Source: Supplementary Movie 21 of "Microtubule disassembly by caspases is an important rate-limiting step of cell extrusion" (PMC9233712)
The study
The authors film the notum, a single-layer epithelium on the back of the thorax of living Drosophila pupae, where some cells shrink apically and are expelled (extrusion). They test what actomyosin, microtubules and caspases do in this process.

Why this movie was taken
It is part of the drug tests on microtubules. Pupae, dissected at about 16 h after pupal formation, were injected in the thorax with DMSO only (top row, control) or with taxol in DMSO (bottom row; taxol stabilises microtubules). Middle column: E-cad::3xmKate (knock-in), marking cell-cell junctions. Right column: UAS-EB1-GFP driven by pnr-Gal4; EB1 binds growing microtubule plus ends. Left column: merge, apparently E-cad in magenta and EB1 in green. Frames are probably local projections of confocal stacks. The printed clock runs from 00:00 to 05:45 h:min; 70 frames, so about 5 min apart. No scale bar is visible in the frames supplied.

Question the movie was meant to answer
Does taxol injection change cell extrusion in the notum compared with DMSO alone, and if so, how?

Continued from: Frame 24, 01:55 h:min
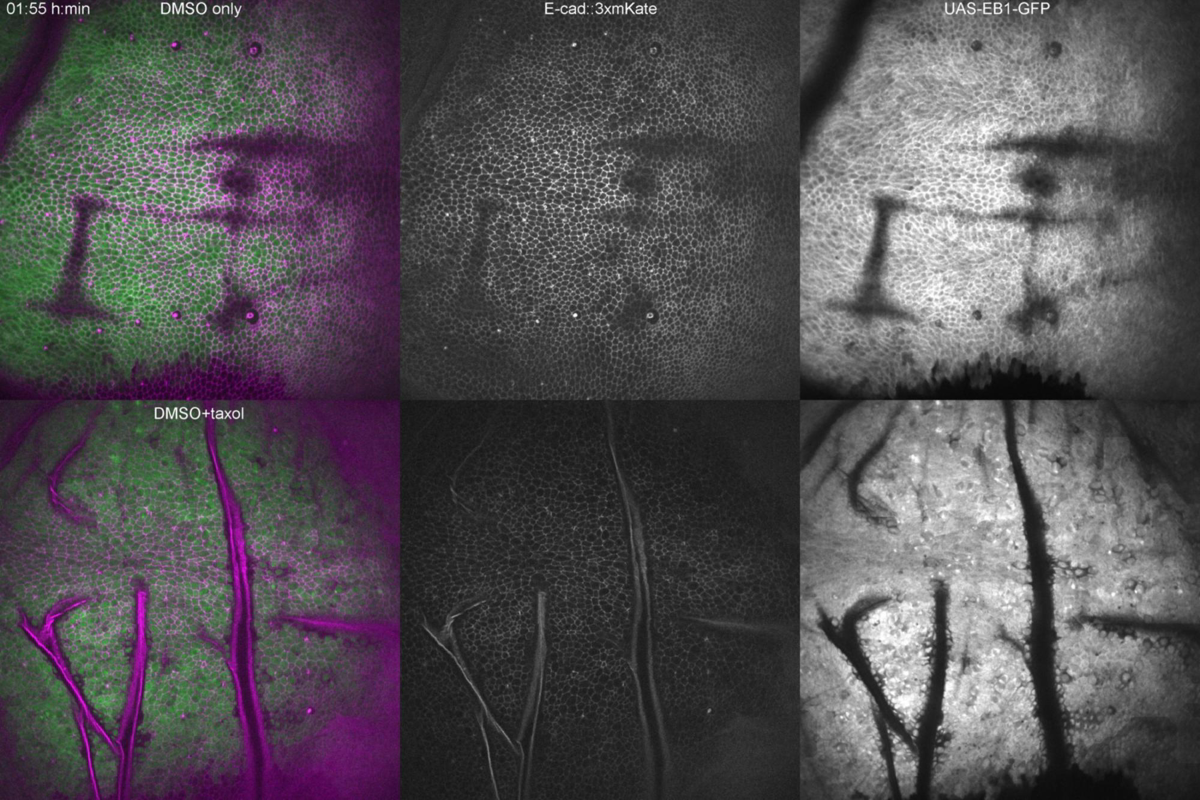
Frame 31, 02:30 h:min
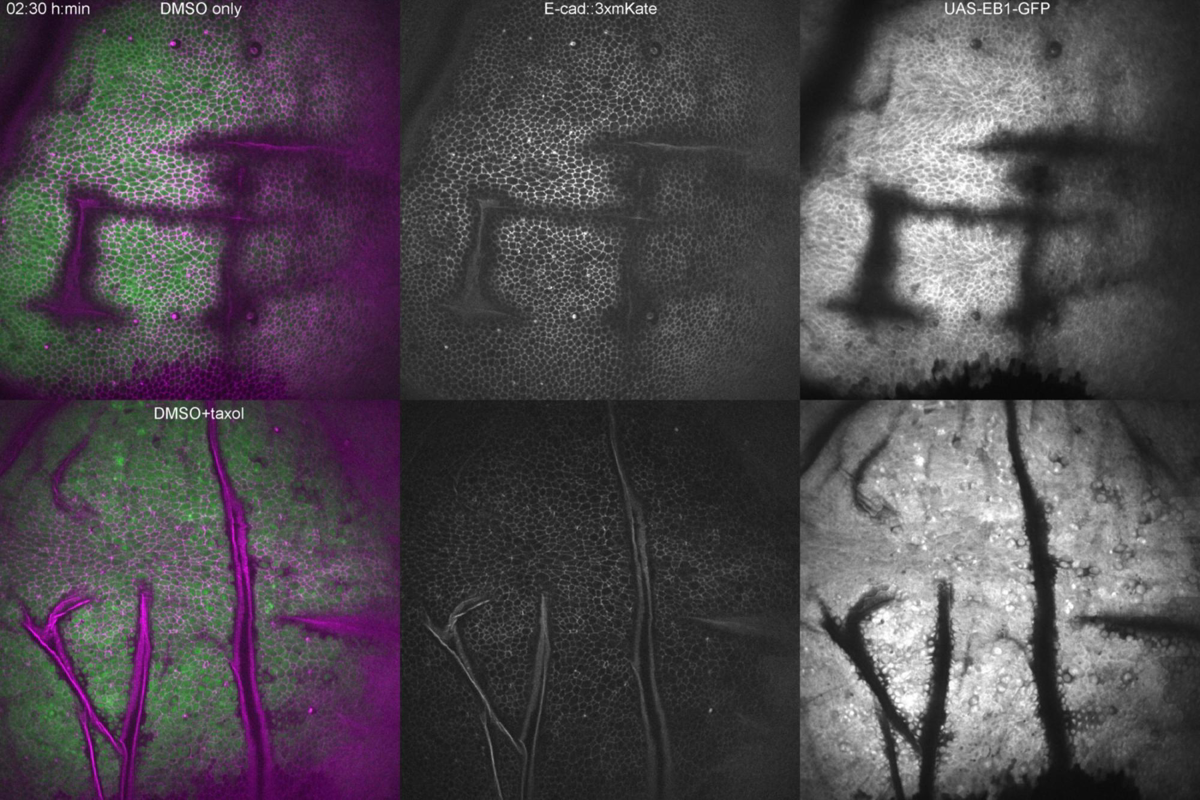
Both epithelia are losing single cells again, so the lull was brief. The control gains one tag at 02:00, one at 02:05 and one at 02:20, all near the midline. The first two lie within about one cell of each other at separate E-cad convergences, so they are more likely neighbours leaving minutes apart than one cell marked twice. The cell tagged at 02:20 had been a tiny ring of E-cad for half an hour and closes to a point by 02:15. The taxol sheet gains two tags at 02:05, on either side of its transverse fold. At one of them, junctions draw into a bright E-cad vertex from about 01:45 to 02:00. Tissue with stabilised microtubules can therefore still close over cells near its midline, with no gap opening. The tally is about 15 to 4.

The control sheet has not torn at 02:30, although EB1-free bands widen abruptly. Thin cuticle-like ridges now appear in the E-cad channel there, resembling the taxol folds, which makes a drug origin for those folds less likely.

Under taxol, several rounded EB1 profiles and bright EB1 clumps also lie away from folds. Some clumps persist in place; mitotic arrest is possible but untested without a chromosome marker.

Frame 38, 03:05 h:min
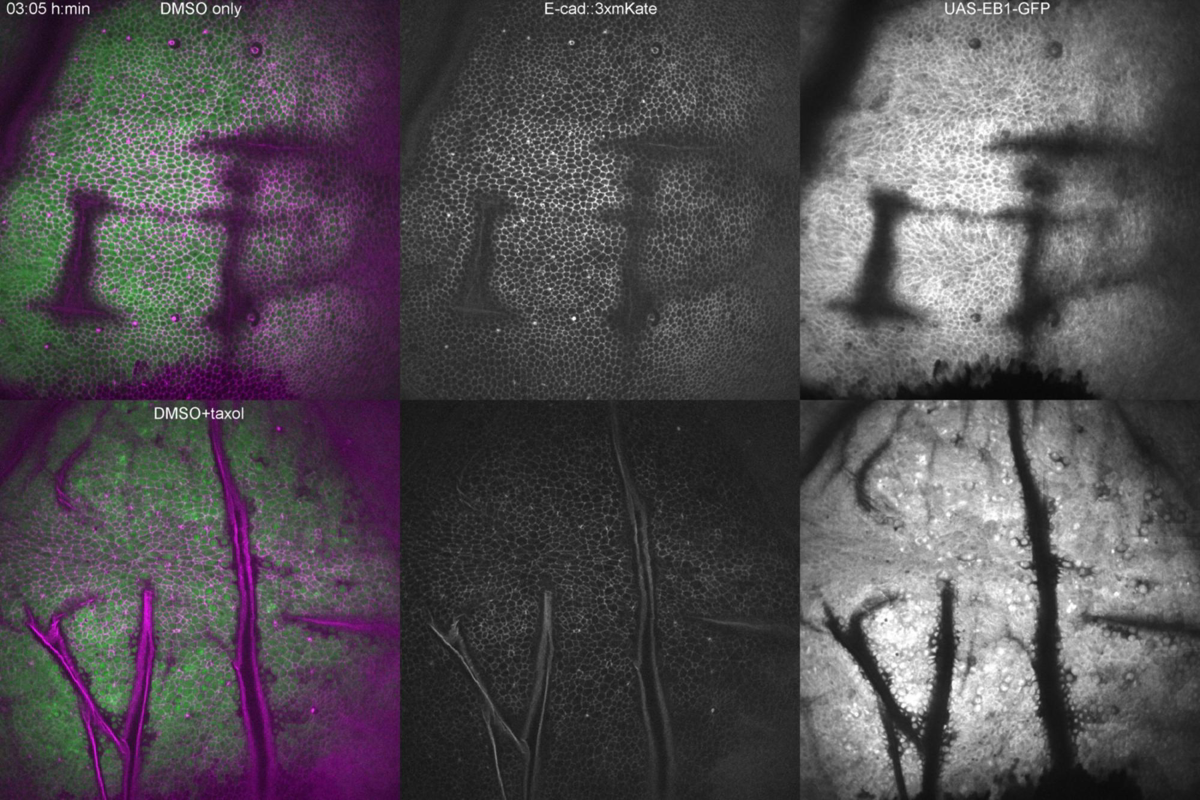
Both epithelia keep shedding single cells without losing their seal. The taxol sheet has three tags at 02:35, all posterior to its transverse fold: two touching, right beside the fold, and one farther back. The control has one at 02:40 near the midline and no other in this interval. So far that makes about 16 control tags and 7 under taxol. Hidden areas make this no more than a hint of a lower rate, but extrusion clearly continues with taxol present. The touching pair also shows that adjacent losses are not special to the control.

In the control, ordered EB1 outlines return by 03:05 where the longitudinal band narrows, and the cuticle-like ridges fade. Those cells had been covered, not lost.

Under taxol, rounded EB1-filled profiles still crowd the folds, and at least one bright clump in the anterolateral tissue holds its place for the full 35 minutes. Dividing notum cells would normally finish sooner, so mitotic arrest remains possible, but a stable microtubule aggregate would look similar.

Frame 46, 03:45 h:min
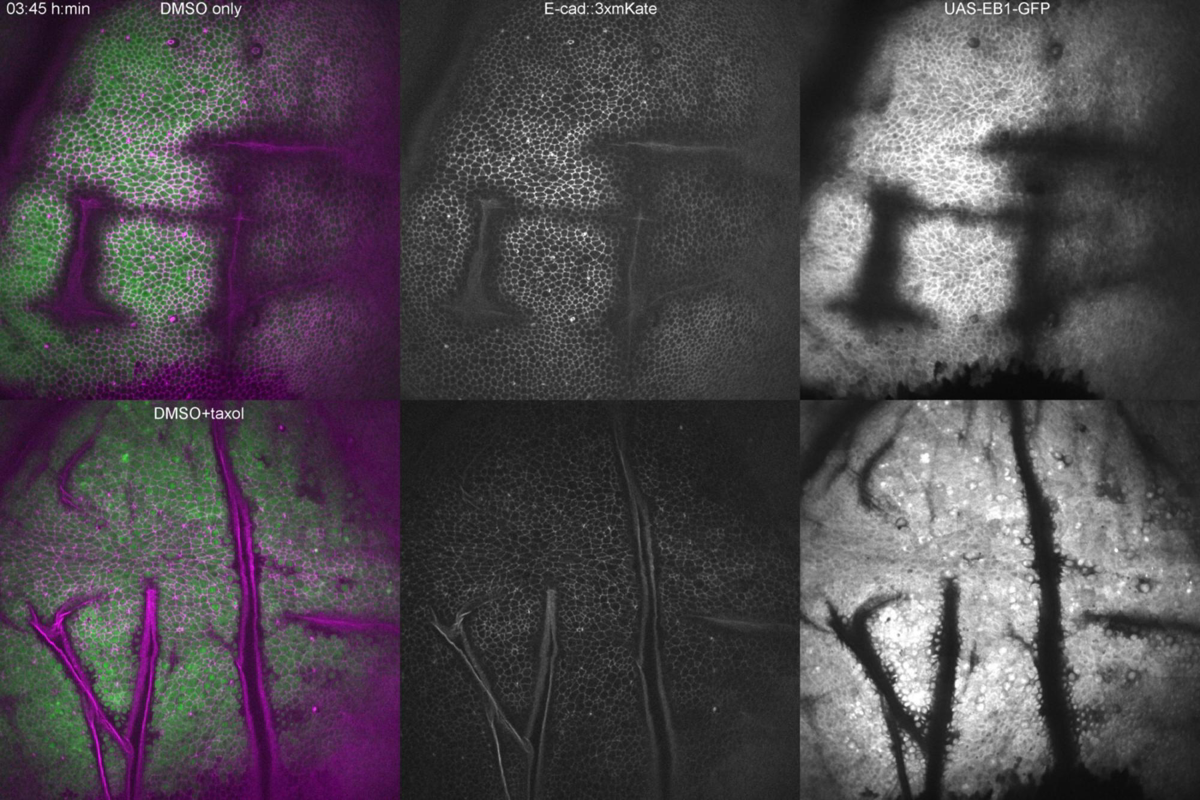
The control epithelium has probably not lost cells across its widening EB1-free bands. Most of the change comes abruptly between 03:40 and 03:45: posterior EB1 fades and cuticle-like ridges sharpen in the E-cad channel, as they did at 02:30. E-cad polygons beside the bands stay packed without visible recoil, so cover or altered sampling depth fits better than tearing.

The taxol epithelium probably sheds one more cell: a single tag appears at 03:10, just posterior to the transverse fold and slightly lateral to the midline. The control gains none in this interval. The tally is now about 16 to 8, so extrusion continues under taxol, and the rate difference remains uncertain.

Taxol cells keep their rounded EB1 profiles and bright clumps. A prominent anterolateral clump has been bright in the same place since about 01:15, two and a half hours, far longer than a normal notum division. E-cad over it outlines polygons of ordinary size, without the single enlarged apex expected of a rounded mitotic cell. A stable microtubule aggregate therefore fits better than an arrested spindle, though a cell below the junctions could be missed.

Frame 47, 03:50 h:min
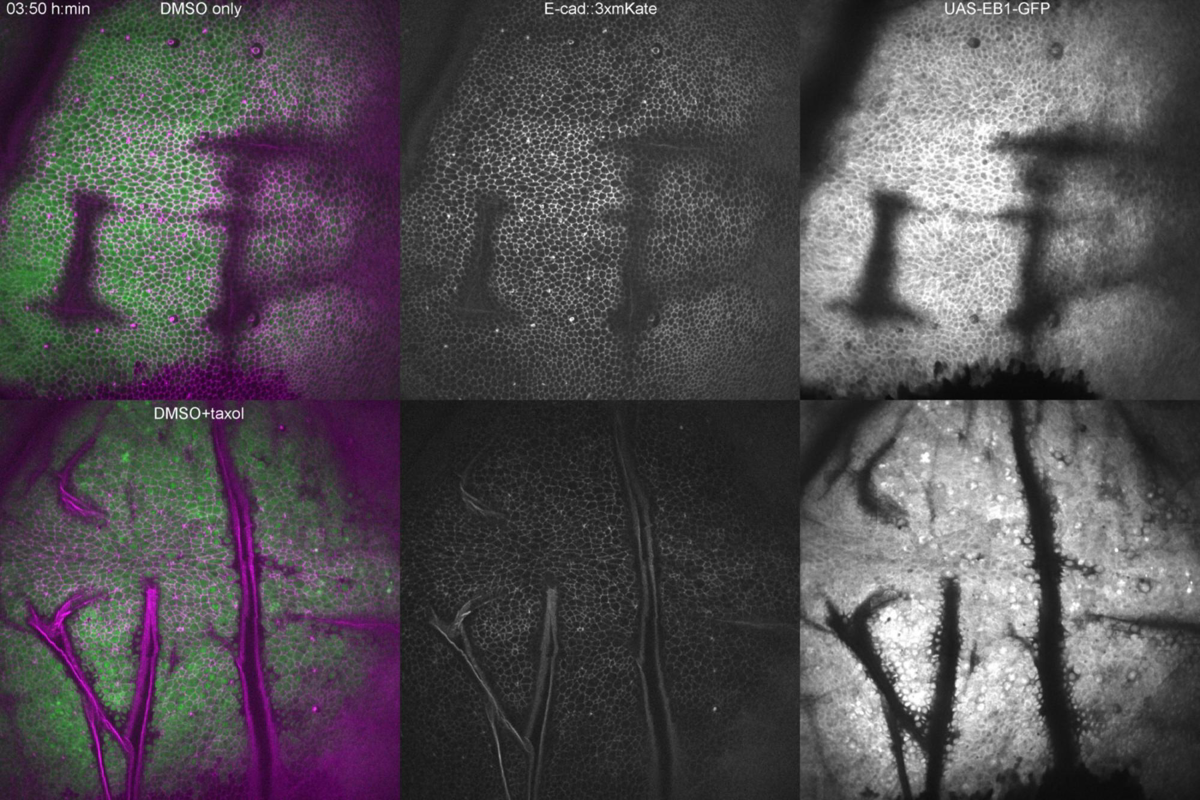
The control epithelium was still there beneath much of the EB1-poor posterior area, which supports cover or a depth error over tearing. Within one five-minute step, EB1 returns to much of that tissue, the longitudinal band thins to a narrow line between ordered cells, and the cuticle-like ridges fade from the E-cad channel. Closed E-cad polygons reappear alongside. Wound repair would be expected to leave stretched or converging cells at the margins, and none are evident. Cells under the remaining transverse bands still cannot be assessed.

The taxol epithelium shows no clear change in cell packing. One anterolateral streak gains a sharp ridge in the E-cad channel while its EB1-poor outline barely alters, again suggesting overlying cuticle rather than new junctions. The rounded EB1 profiles and the prominent multi-lobed anterolateral clump persist, so stabilised microtubule structures remain plausible, but arrested mitosis is unproven.

Neither sheet gains a tag, leaving the extrusion tally at about 16 to 8.

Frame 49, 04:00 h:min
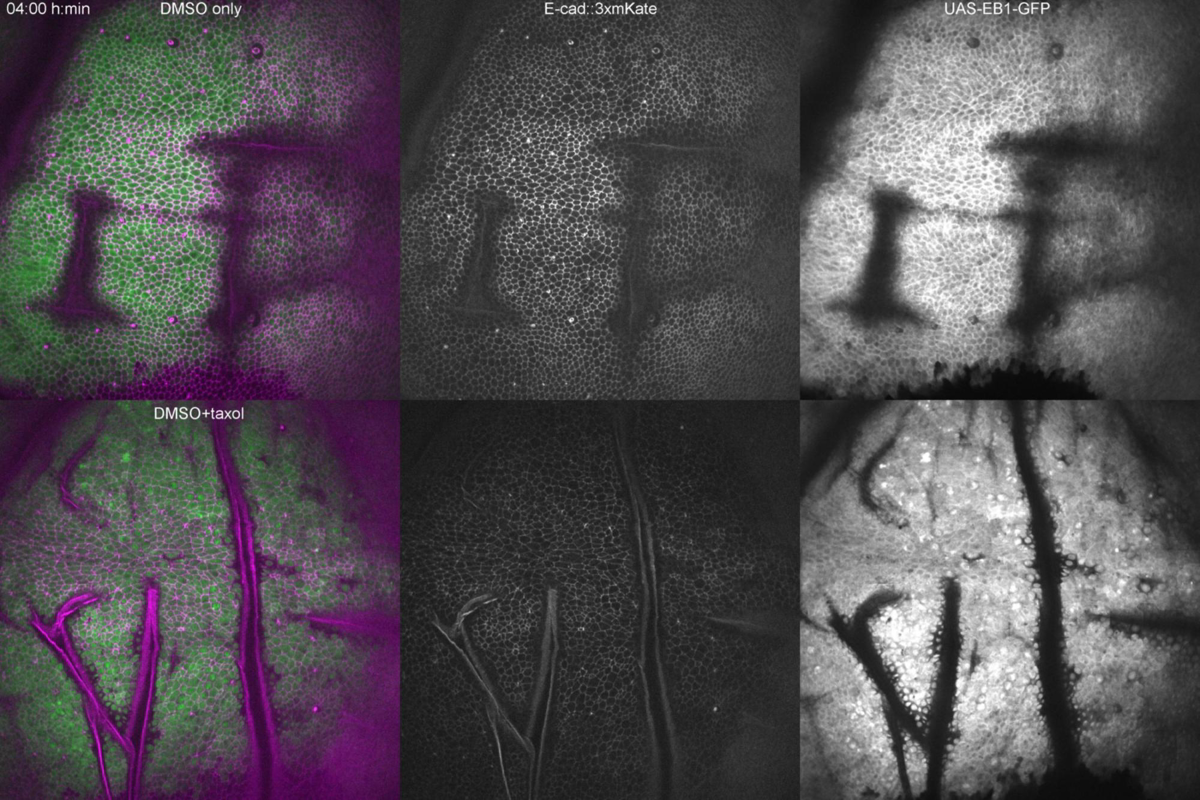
The taxol epithelium remains sealed and was probably intact beneath its anterolateral streak. By 03:55 the sharp E-cad-channel ridge there has faded, the EB1-poor arc has thinned, and EB1 signal returns along its edges without evident stretching or convergence of the bordering cells. Exposure of previously covered or poorly sampled cells explains this better than five-minute repair. The arc does not vanish, so cells beneath its core still cannot be scored.

The multi-lobed anterolateral EB1 clump keeps its place and shape, now more than two and a half hours after it became bright. Such stability suggests microtubules that are not being dismantled, and with ordinary polygons still over it, an aggregate looks likelier than a stalled spindle.

The control cells keep their ordered polygons, and the EB1-poor bands barely change. Neither sheet gains a tag, so the tally stays at about 16 to 8. Ten quiet minutes resemble earlier lulls and add nothing about taxol's effect on rate.

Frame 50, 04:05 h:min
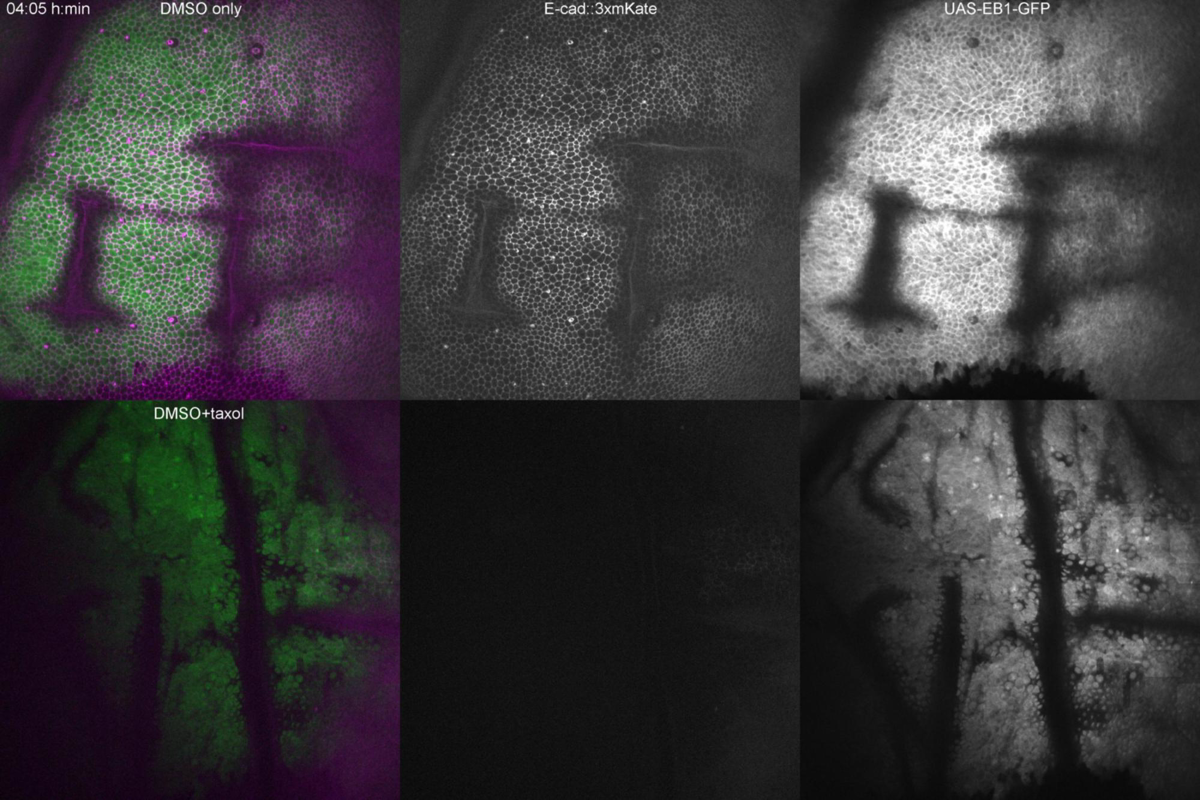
The taxol epithelium has probably not dismantled its junctions; the projection has dropped below them. In one step, E-cad outlines vanish almost everywhere except for faint polygons posterior to the transverse fold near the midline. The bright cuticle-like ridges fade with them, which loss of cell adhesion would not explain. EB1 also dims, most strongly anteriorly and laterally, so the pupa has probably shifted or tilted relative to the focal plane.

EB1-filled rounded profiles separated by dark gaps now extend further from the folds, especially posteriorly. They are probably cell bodies cut below the apical surface; sheet-wide rounding or detachment within five minutes is unlikely. This supports depth as the cause of many rounded profiles beside the folds. The anterolateral clump remains as a dimmer trace in place, so its nature is still unresolved.

The control sheet keeps its polygons. Neither pupa gains a tag, but taxol extrusions cannot be scored at this depth.

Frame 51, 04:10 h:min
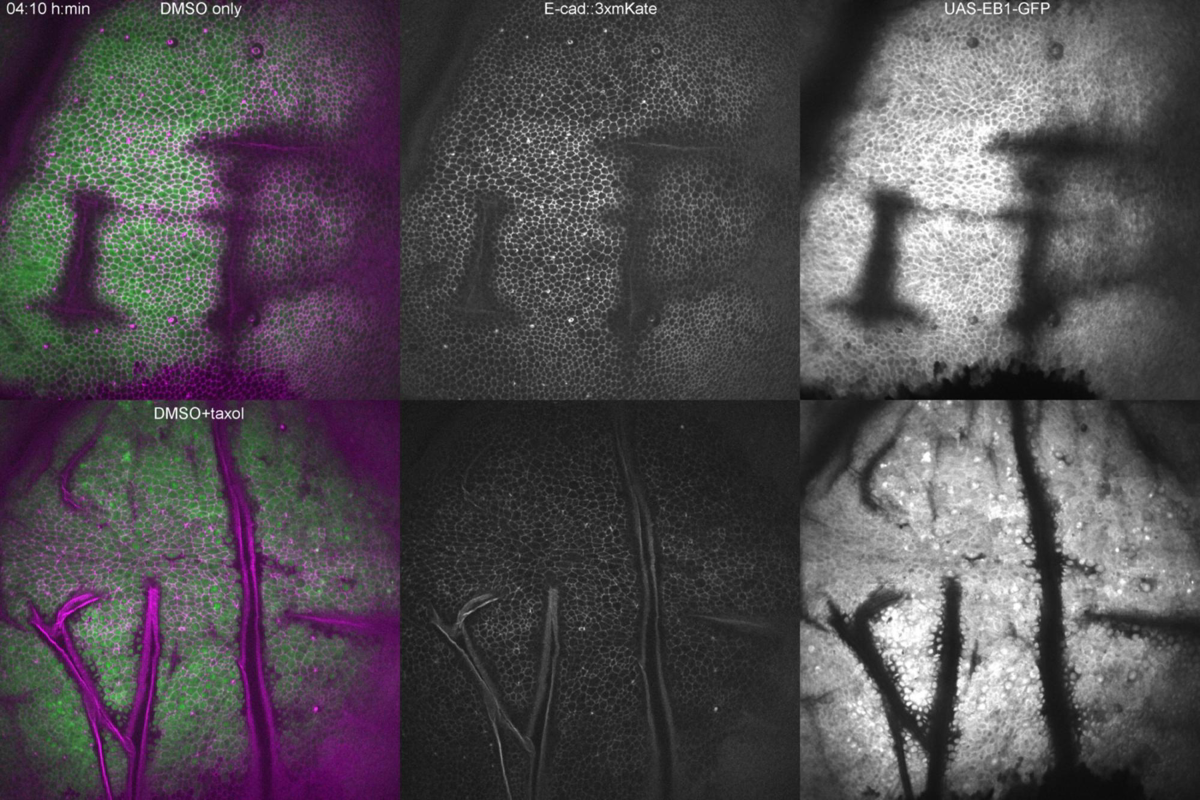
The taxol epithelium had kept its junctions; the projection has simply come back up to them. Closed, packed E-cad polygons reappear across most of the sheet in five minutes, too fast and too orderly for cells to have rebuilt lost adhesion. Posterior to the transverse fold, many separated EB1 profiles give way to a near-continuous meshwork, as expected if cell bodies had been sampled below their apices.

Rounded EB1 profiles still line the folds and crowd the wedge between two converging anterolateral folds, where sharp cuticle-like ridges reappear in the E-cad channel. Deeper sampling may explain those at the fold edges. Within the wedge, however, E-cad polygons are sharp, so the junctions there are in view while EB1 still ignores their outlines. Redistribution of EB1 in drug-treated cells therefore remains a real possibility, unless the two channels were sampled at different depths.

The multi-lobed anterolateral EB1 clump is bright again in the same place, about three hours after it became bright. It therefore survived the focal change, though its nature is unresolved.

The control barely changes. No tags appear, so the tally stays at about 16 to 8.

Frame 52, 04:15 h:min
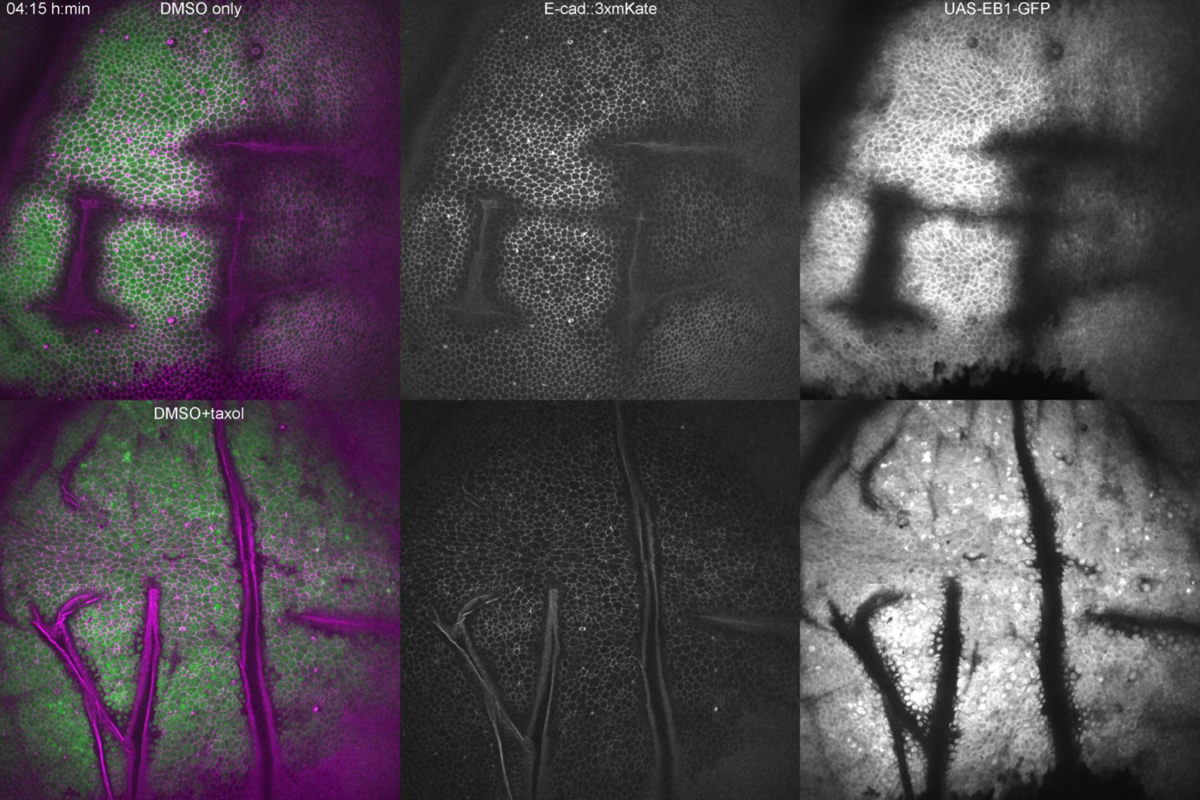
The control epithelium has probably lost focus or become covered along its bands again, rather than lost cells. Posterior EB1 dims, the longitudinal and posterior transverse bands broaden, and cuticle-like ridges sharpen in the E-cad channel, the same combination seen at 02:30 and 03:45. The posterior bristle sockets fade along with the cells around them; since a socket would not disassemble in five minutes, this favours sampling depth. Between the bands, an island of cells keeps closed, packed E-cad polygons, without the stretching or recoil expected beside a tear. Its cells show clearer dark centres ringed by EB1, which probably also reflects a slightly different depth rather than rapid microtubule reorganisation.

The taxol epithelium barely changes: junctions stay closed, rounded EB1 profiles still line the folds, and the multi-lobed anterolateral clump holds its place.

No tags appear, so the tally remains about 16 to 8, but more control cells are now hidden from scoring.

